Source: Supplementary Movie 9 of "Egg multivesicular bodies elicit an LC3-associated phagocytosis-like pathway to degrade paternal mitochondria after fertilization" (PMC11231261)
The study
The authors examine what happens to the father's mitochondria inside Drosophila melanogaster eggs after fertilization, and test which egg proteins take part. The fly sperm tail carries one very long mitochondrion, the mitochondrial derivative (MD).

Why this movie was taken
It shows a living egg whose mother expressed an shRNA against rubicon (maternal knockdown) together with mCherry-tagged Atg8a, an LC3-family autophagy protein. The sperm's MD carries a green fluorescent protein (DJ-GFP), displayed here in magenta; Atg8a is displayed in white/grey. Left panel: MD and Atg8a together. Right panel: Atg8a alone. The view appears to be the anterior end of the egg; the dashed line seems to trace its outline. Eggs were collected 0-15 min after laying and filmed by spinning disc confocal microscopy. The printed clock (hh:mm:ss) runs from 0:00:00 to 3:00:00. The frame interval and the length of the scale bar are not given. A companion movie shows an egg without the knockdown.

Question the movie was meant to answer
In an egg with reduced Rubicon, does Atg8a signal appear along the sperm tail, and if so when and over how much of it, and what happens to the MD over time?

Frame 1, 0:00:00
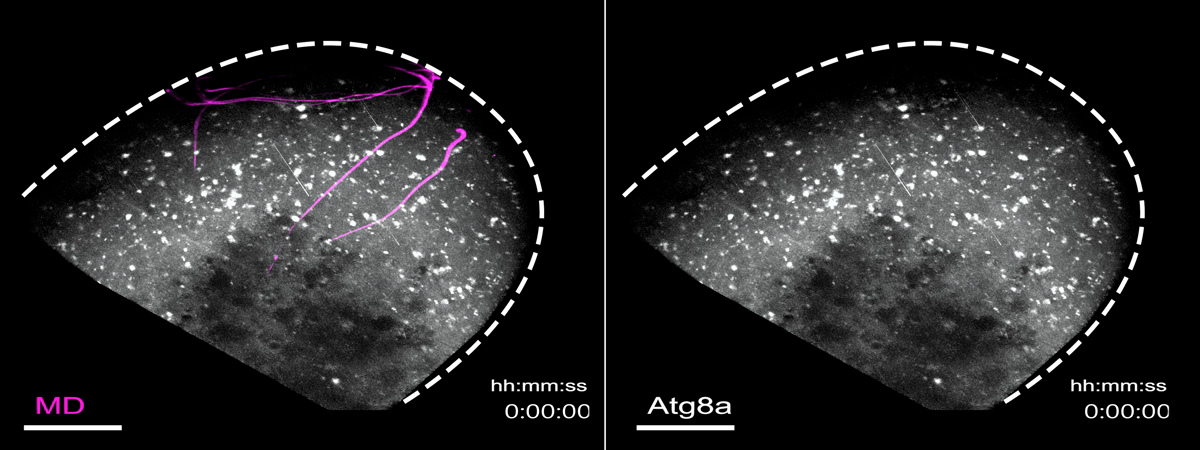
A fly egg has taken in the whole sperm, including a tail far longer than the egg, so the paternal mitochondrial derivative (MD) lies folded in the anterior cytoplasm. Several DJ-GFP-marked stretches sweep beneath the surface and dip inward; the apparent breaks are probably where the tail leaves the imaged volume.

Earlier work in flies found that egg-derived vesicles and autophagy proteins gather on the tail, and the MD is then broken up and degraded, leaving maternal mitochondria for the embryo. This resembles LC3-associated phagocytosis, in which Atg8/LC3 is conjugated to a single existing membrane rather than to a new double-membraned autophagosome. Rubicon supports that route in mammals and in fly glia (PMC10227080), where it works with the Vps34 complex that makes PI3P, yet it restrains canonical autophagy (PMC6381146). Depleting maternal Rubicon therefore asks whether Atg8a can still reach the tail and whether the MD still breaks up.

At the start the MD is long, smooth and largely continuous. The egg already holds plentiful Atg8a, diffuse and in many bright puncta, probably autophagic or endolysosomal compartments, but these are scattered without outlining the tail. Only a faint, broken streak lies near the MD's uppermost stretch, so slight local recruitment cannot be excluded. A few thin, perfectly straight lines in the Atg8a image cross the tail's direction; they are probably on the eggshell and do not mark the tail.

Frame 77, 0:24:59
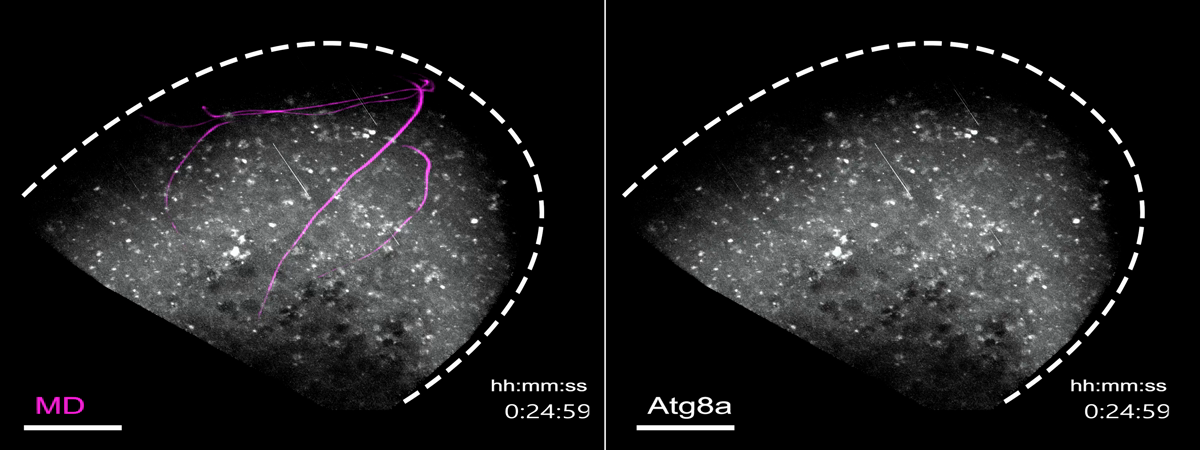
The egg cytoplasm is carrying the sperm tail around without yet breaking it up. The MD's folds bend and shift over these 25 minutes: the hooked stretch opens into a broad arc and the long one curves deeper into the egg. Slow cytoplasmic flow probably does this; in early fly embryos such flow accompanies the nuclear cycles. The MD stays smooth and bright, and a gap in its long stretch closed by 10 minutes, supporting the view that the breaks are where the tail leaves the imaged volume.

Atg8a still does not outline the tail. The faint streak near the uppermost stretch has not grown, which weakens the case for early recruitment there. This absence is informative: in the companion egg without the knockdown, an Atg8a line lies on part of the tail by 0:20 and almost no DJ-GFP is left in view by 0:25, although the two eggs may differ in age and are only one each.

Meanwhile the large Atg8a puncta become fewer and dimmer while the diffuse pool persists, so bleaching alone is an unlikely cause; turnover, Atg8a release or movement out of the volume could contribute.

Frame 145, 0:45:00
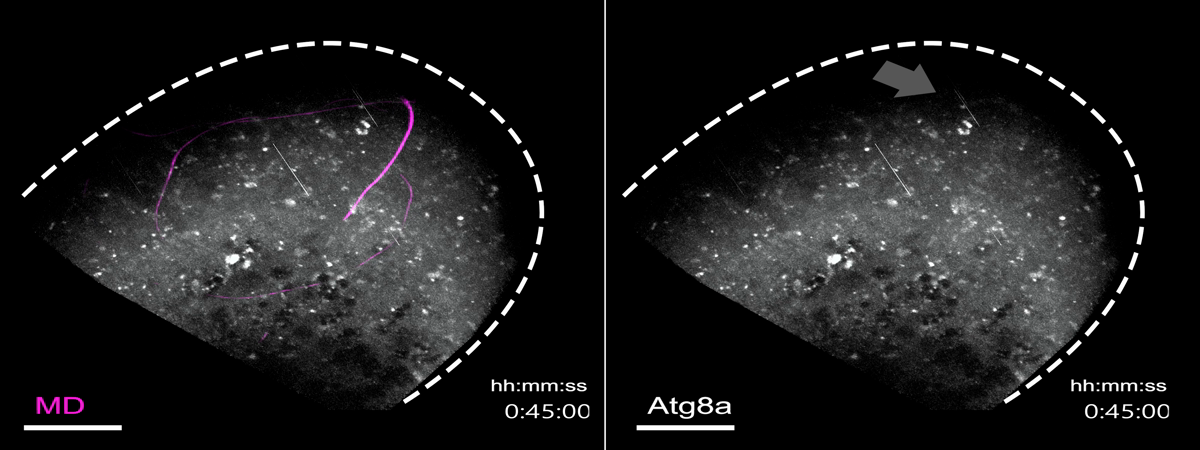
The egg is still holding the paternal MD as smooth lengths rather than dispersed pieces, but less of it remains in view. The thick stretch loses roughly half its visible length from its inner end, mostly in the first 10 minutes. By 30 minutes a short piece lies near its former inner end while the part between has vanished, and the hooked stretch now runs on into the deeper cytoplasm as one long, thin arc. Flow carrying the tail through the imaged volume probably explains this, although a break cannot be excluded.

The paired strands under the surface dim to one faint strand, with only about a fifth of the DJ-GFP signal they had at 25 minutes. The thick stretch stays bright, so uniform bleaching is unlikely. The faint strand keeps much the same path as it dims, so local loss of DJ-GFP is a serious possibility beside movement out of focus.

The authors' arrow now points toward the tail's upper stretch, presumably a site of interest for Atg8a, but any signal there is too faint to call a coat. Smaller Atg8a puncta keep thinning out while a few large clusters persist, so the compartments do not all behave alike.

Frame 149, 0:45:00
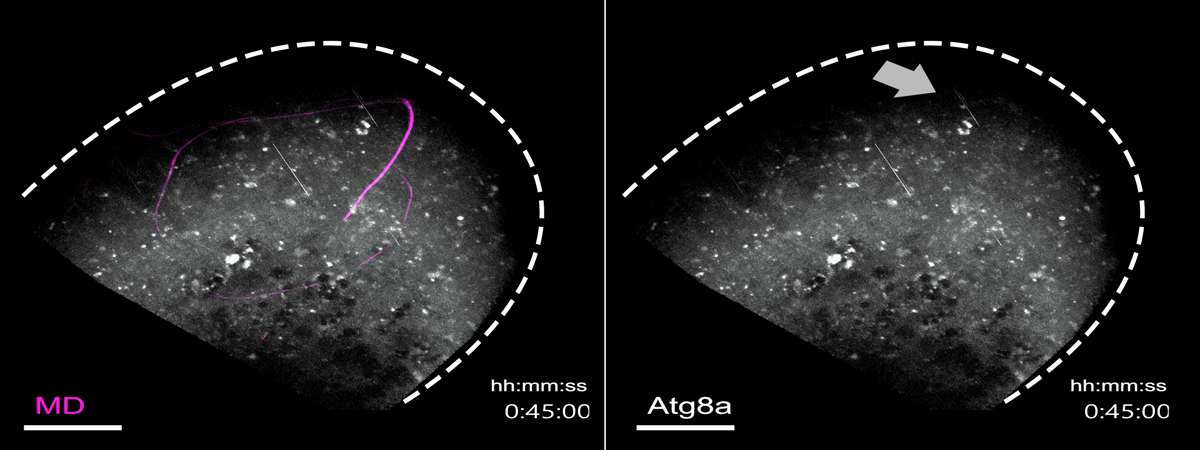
The egg has not changed here: the clock stays at 0:45:00 while the authors hold a single image and fade in their arrow, so this interval says nothing about how fast Atg8a is recruited or the MD lost.

The held image does show the state of the system at 45 minutes. The arrow singles out the thin stretch of the tail just beneath the egg surface, close to where it bends into the thick stretch. Atg8a there is at most marginally above the surrounding cytoplasm, and the brightest part of the MD runs through the cytoplasm without a matching Atg8a line; a punctum near its inner end could be a chance overlap. So if Rubicon-depleted cytoplasm is recruiting Atg8a to the tail at all, the recruitment is weak and local, and most of the visible MD remains smooth and uncoated. The companion egg without the knockdown had Atg8a lines on the tail and almost no DJ-GFP in view well before this clock time, so recruitment here looks at least delayed; whether it fails needs later times.

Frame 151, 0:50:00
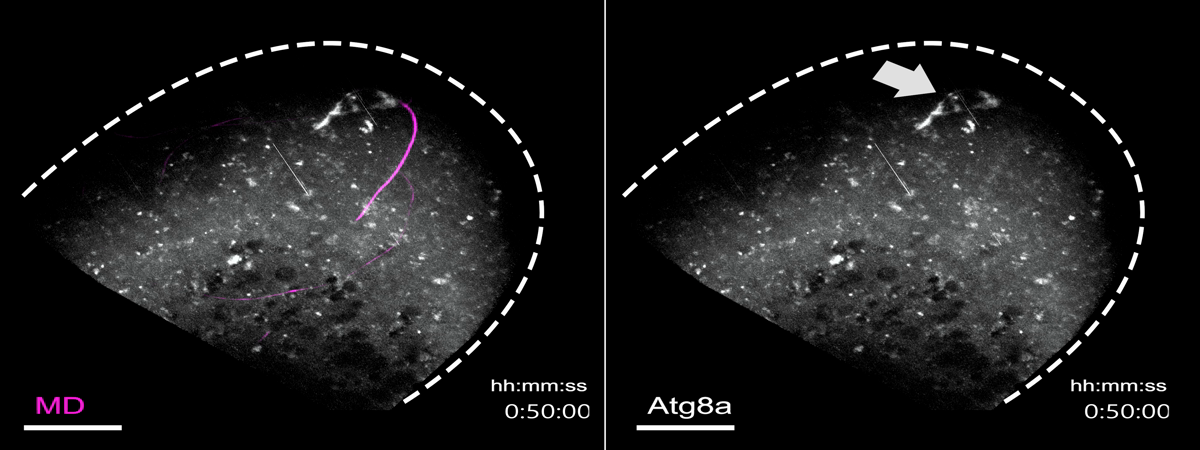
Atg8a now gathers strongly at one site beneath the egg surface, so Rubicon-depleted cytoplasm has not lost all capacity to concentrate it near the tail. Between 45 and 50 minutes, a bright, irregular, branching ribbon appears where the thin MD stretch ran and reaches almost to the upper end of the thick stretch. A coat assembling on egg-derived membranes around the tail could form within minutes, perhaps through residual Rubicon or another route; an Atg8a-rich structure drifting into the imaged volume would look the same at this interval.

DJ-GFP is no longer visible along most of the ribbon, so direct overlap with the MD cannot be shown. Local degradation is possible, but strands farther along the tail also fade without gaining Atg8a, making movement out of focus at least as likely.

The thick MD stretch stays smooth, bright and uncoated right beside the ribbon. Any recruitment is therefore confined to a short segment, without spreading so far.

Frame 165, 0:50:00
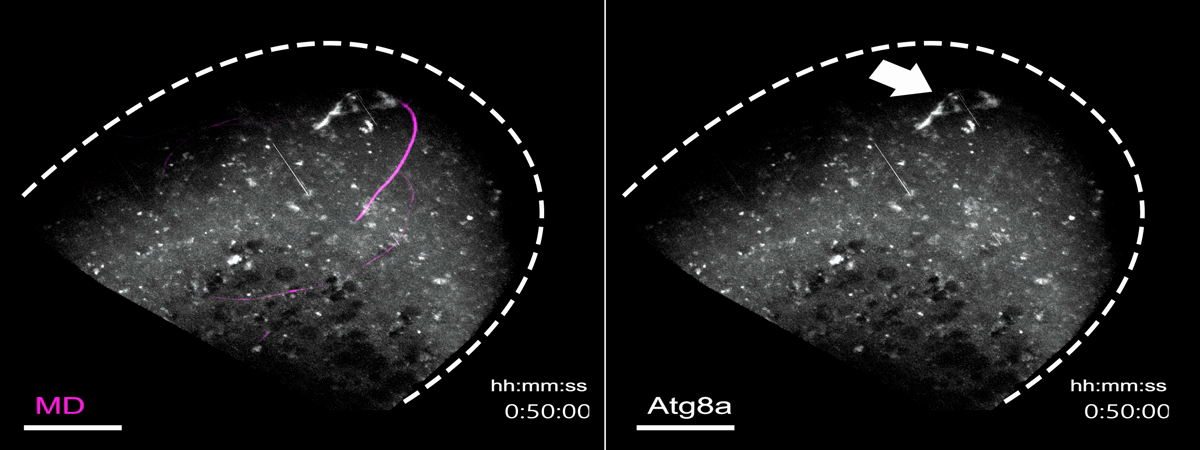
The egg does not change here: the clock stays at 0:50:00 while the authors hold one image and their arrow brightens and shifts, so nothing can be read about how fast Atg8a gathers or the MD is lost.

The held image refines the last note. The new Atg8a beneath the egg surface is not one continuous ribbon but has two main parts: a bright, branching strip at the arrow and a hazier patch touching the upper end of the thick MD stretch. The compact curled body slightly deeper is not new; it has sat near there since about 0:35 and is probably an independent vesicle cluster. A uniform coat conjugated along one membrane should follow the tail smoothly, so this patchiness fits better with clustered egg vesicles or a partly covered, partly in-focus segment. The patch at the MD's upper end is the best candidate for real contact, yet the thick stretch beyond it stays smooth and uncoated. Whether Atg8a spreads from there needs later times.

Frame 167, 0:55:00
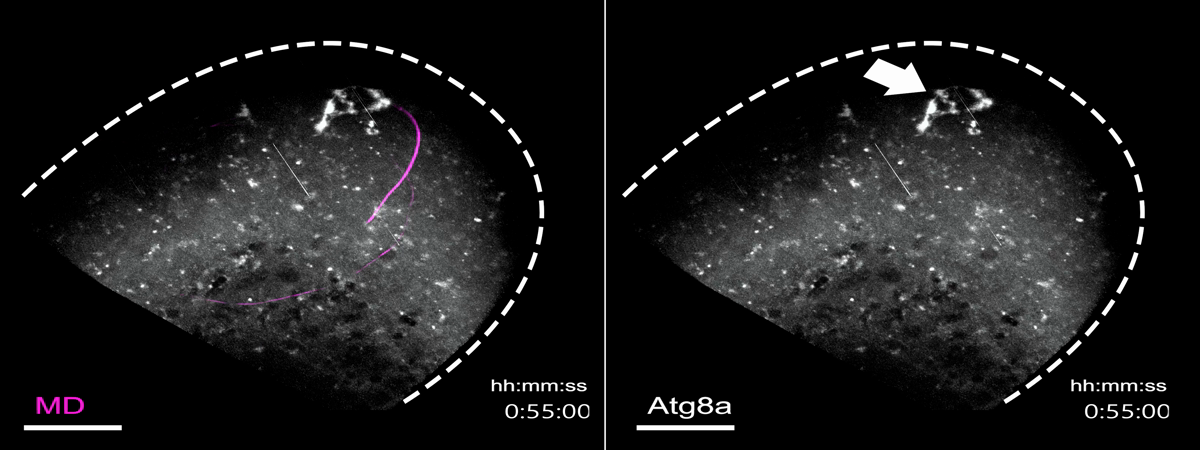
The egg is concentrating more Atg8a at the same site beneath its surface. In five minutes the branching strip thickens and brightens into an open mesh, and the hazy patch by the upper end of the thick MD stretch becomes a bright clump. The mesh gains signal almost in place, which favours continued recruitment or clustering of Atg8a-bearing vesicles over simple drift, though rising into focus remains possible. A second, smaller Atg8a patch appears farther along the surface, close to the fading thin strand, so accumulation may not be limited to one site.

The uppermost tip of the thick MD stretch dims beside the brightening clump. That could be early local loss of DJ-GFP or the tail tilting out of view. The rest of this stretch stays smooth and uncoated, its inner end merely shifted, and the deep strand persists. Rubicon-depleted cytoplasm thus builds strong but patchy Atg8a assemblies, without visible spread along the tail. Their mesh-like shape still fits clustered membranes better than an even coat.

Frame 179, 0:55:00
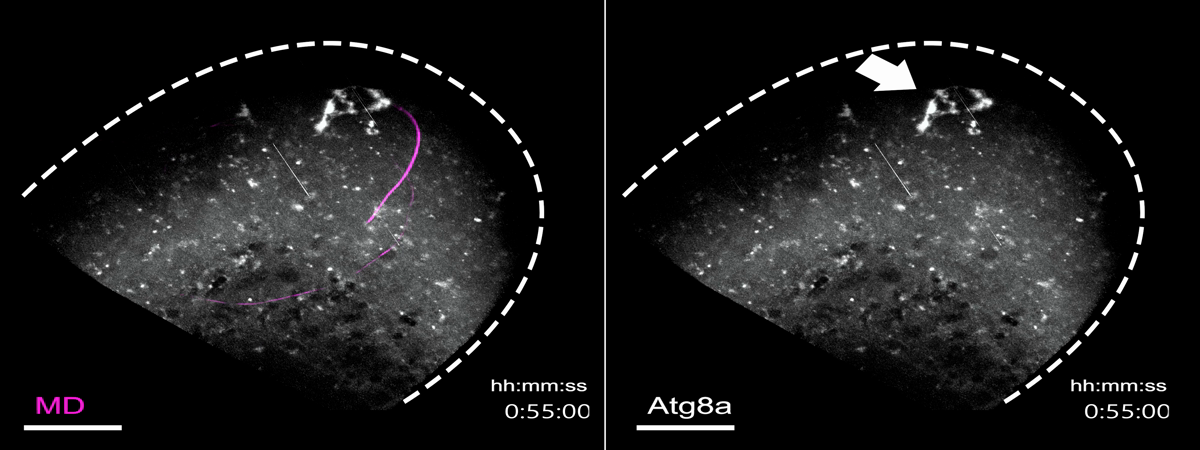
The egg does not change here: the clock stays at 0:55:00 while one image is held and only the authors' arrow moves, so the interval says nothing about the rate of Atg8a recruitment or MD loss.

The held image does show how unevenly Rubicon-depleted cytoplasm deals with one tail. Beneath the surface, Atg8a forms bright struts around dark gaps, and its clump ends about where the thick MD stretch begins. The two signals meet there with little clear overlap. Either DJ-GFP has been lost inside the mesh, or that part of the tail lies out of focus; the mesh may also be membrane gathered beside the tail rather than on it. Deeper in the same cytoplasm, the thick stretch and the thin strand among the dark, Atg8a-poor bodies, probably yolk or lipid, have no matching Atg8a line. At 55 minutes, then, strong Atg8a accumulation remains local, and most of the visible MD is still uncoated.

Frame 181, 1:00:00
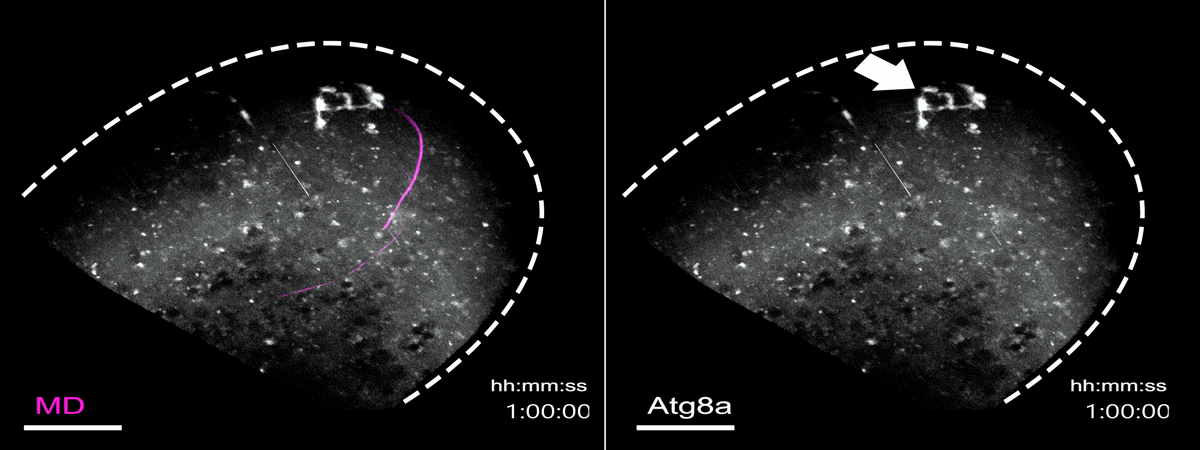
The egg now reshapes its Atg8a assembly more than it enlarges it. The mesh beneath the surface tightens into sharper struts around a closed loop, covering about the same area. Its inner edge is now a thin, nearly straight bar that follows the path the lost MD strand held at 45 minutes and runs toward the dimmed tip of the thick MD stretch. This is the best sign so far that part of the assembly lies on a tail segment that has lost its DJ-GFP, although the tail has shifted since then, so chance alignment remains possible. The other struts leave this line, as vesicles clustered beside it would.

The second patch farther along the surface draws out into a narrow streak with a faint curved extension. A streak would fit Atg8a lining up on another tail segment, but the thin MD strand near it is no longer visible and did not lie exactly under it, so overlap remains unproven.

The thick MD stretch remains smooth and uncoated, though its upper tip is still faint. The hooked stretch swings in against its lower part, and the gap between that stretch and the deep strand closes, which supports one tail weaving through the imaged volume rather than separated fragments. Local Atg8a gathering has not yet been followed by clear MD breakup.

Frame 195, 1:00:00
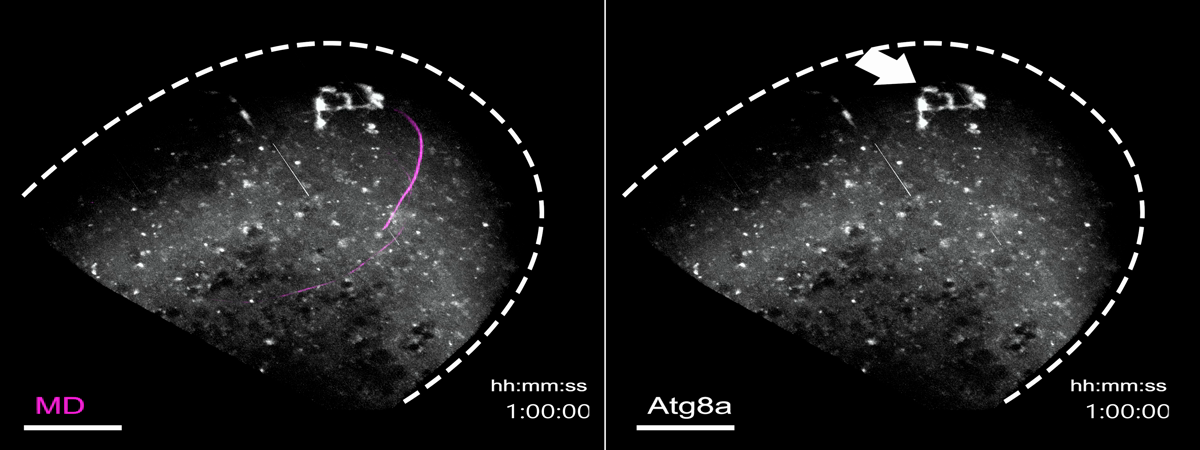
The egg does not change here: the clock stays at 1:00:00 while one image is held and only the authors' arrow moves, so the interval says nothing about how fast Atg8a gathers or the MD is lost.

The held image does show that the second Atg8a site is beaded. A bright spindle-shaped segment, a smaller spot and a faint arc follow one curve beneath the surface, as separate membrane patches along a single filament would. This makes a partly decorated tail segment somewhat more plausible, but with no DJ-GFP visible there, a chance row of vesicles remains possible.

Elsewhere, some Atg8a puncta cluster around a dark body deeper in the cytoplasm, probably autophagic or endolysosomal compartments beside yolk or lipid. Atg8a therefore also gathers away from the tail, so a bright cluster alone does not prove tail targeting. At one hour, the thick MD stretch remains intact and uncoated.

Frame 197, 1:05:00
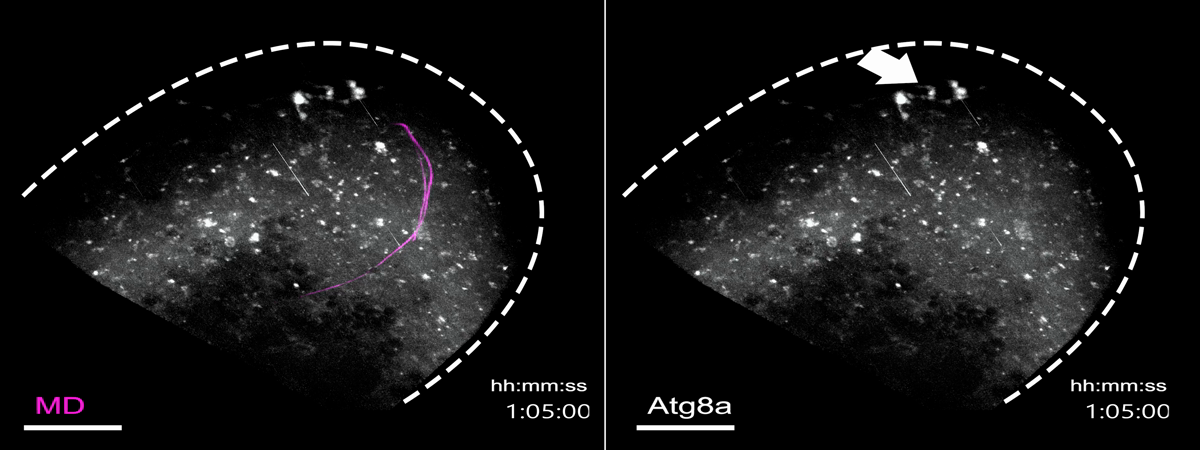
The egg's cytoplasm has shifted, carrying the visible tail deeper while much of the Atg8a assembly leaves view or comes apart. The hooked stretch, which had been swinging in against the thick one since 45 minutes, now runs close alongside it, and the two meet in one nearly continuous arc that leads into the deep strand. These are probably neighbouring folds of one tail gathered by flow. The upper tip of the thick stretch is bright again and sharply hooked, so its earlier dimming was more likely tilt out of focus than DJ-GFP loss.

Beneath the surface, the Atg8a mesh shrinks to a few compact clumps joined by faint bridges, and the beaded second site almost disappears. Vesicle coalescence or Atg8a release could do this, but with the yolk-like dark region and many puncta also rearranged, movement through the imaged volume is at least as likely. The gap between the nearest clump and the MD tip widens, weakening the case for firm contact there. The visible MD is still smooth and uncoated at 65 minutes.

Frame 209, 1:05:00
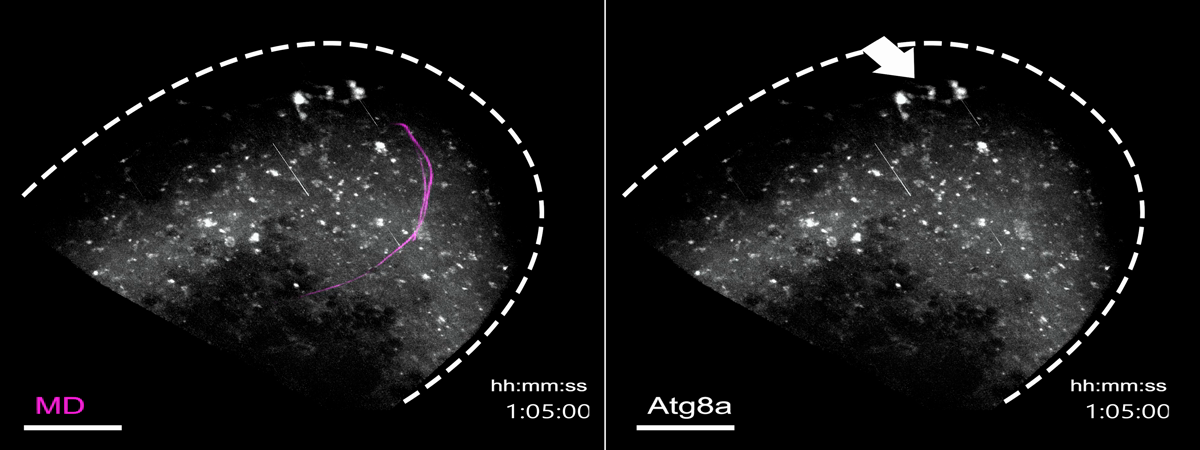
The egg does not change here: the clock stays at 1:05:00 while one image is held and only the authors' arrow moves, so the interval says nothing about how fast Atg8a gathers or disperses, or how fast the MD is lost.

The held image does show that the remaining Atg8a under the egg surface is concentrated in three knots, one trailing a short tail inward, linked by thin, dim strands. Knots on thin links would fit clustered vesicles, or patches of membrane on a tail segment that no longer shows DJ-GFP; without that signal the two cannot be separated.

Deeper in the egg, a faint, grainy Atg8a patch lies at or just beside the sharp lower bend of the MD arc. It is broader than the tail and does not follow it, so chance overlap with a vesicle cluster is as likely as early recruitment. The rest of the bright arc has no matching Atg8a line.

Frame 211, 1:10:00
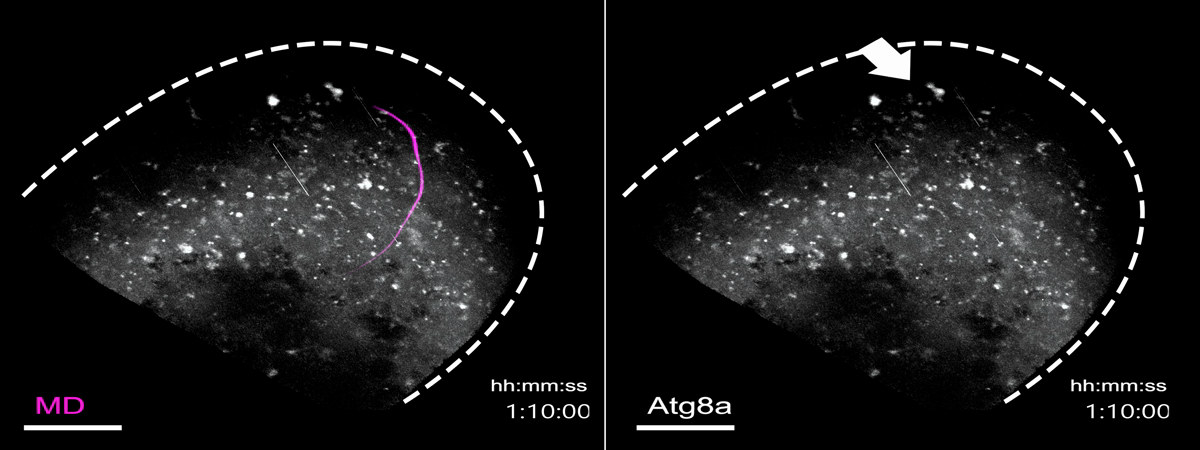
The egg's cytoplasm keeps shifting, and the Atg8a assembly beneath the surface is reduced to two separate clumps. These move the same way along the surface and stay about equally far apart, so they are probably the outer two of the earlier three knots; the middle knot and the thin links are gone. Vesicle coalescence, Atg8a release or loss of the links from focus would all fit.

The diffuse Atg8a withdraws from the surface, leaving a wider dim zone dotted with small puncta. Cytoplasmic contraction or flow probably contributes, though a change in focal depth could look similar.

The MD is now one smooth arc. Its upper end extends toward the surface and the nearest clump, while its deep end and parallel strand leave view or, for the strand, overlap the main one. The grainy Atg8a patch now lies clear of the tail, favouring chance overlap earlier. One small Atg8a spot touches the MD's upper end, but no coat is visible at 70 minutes.

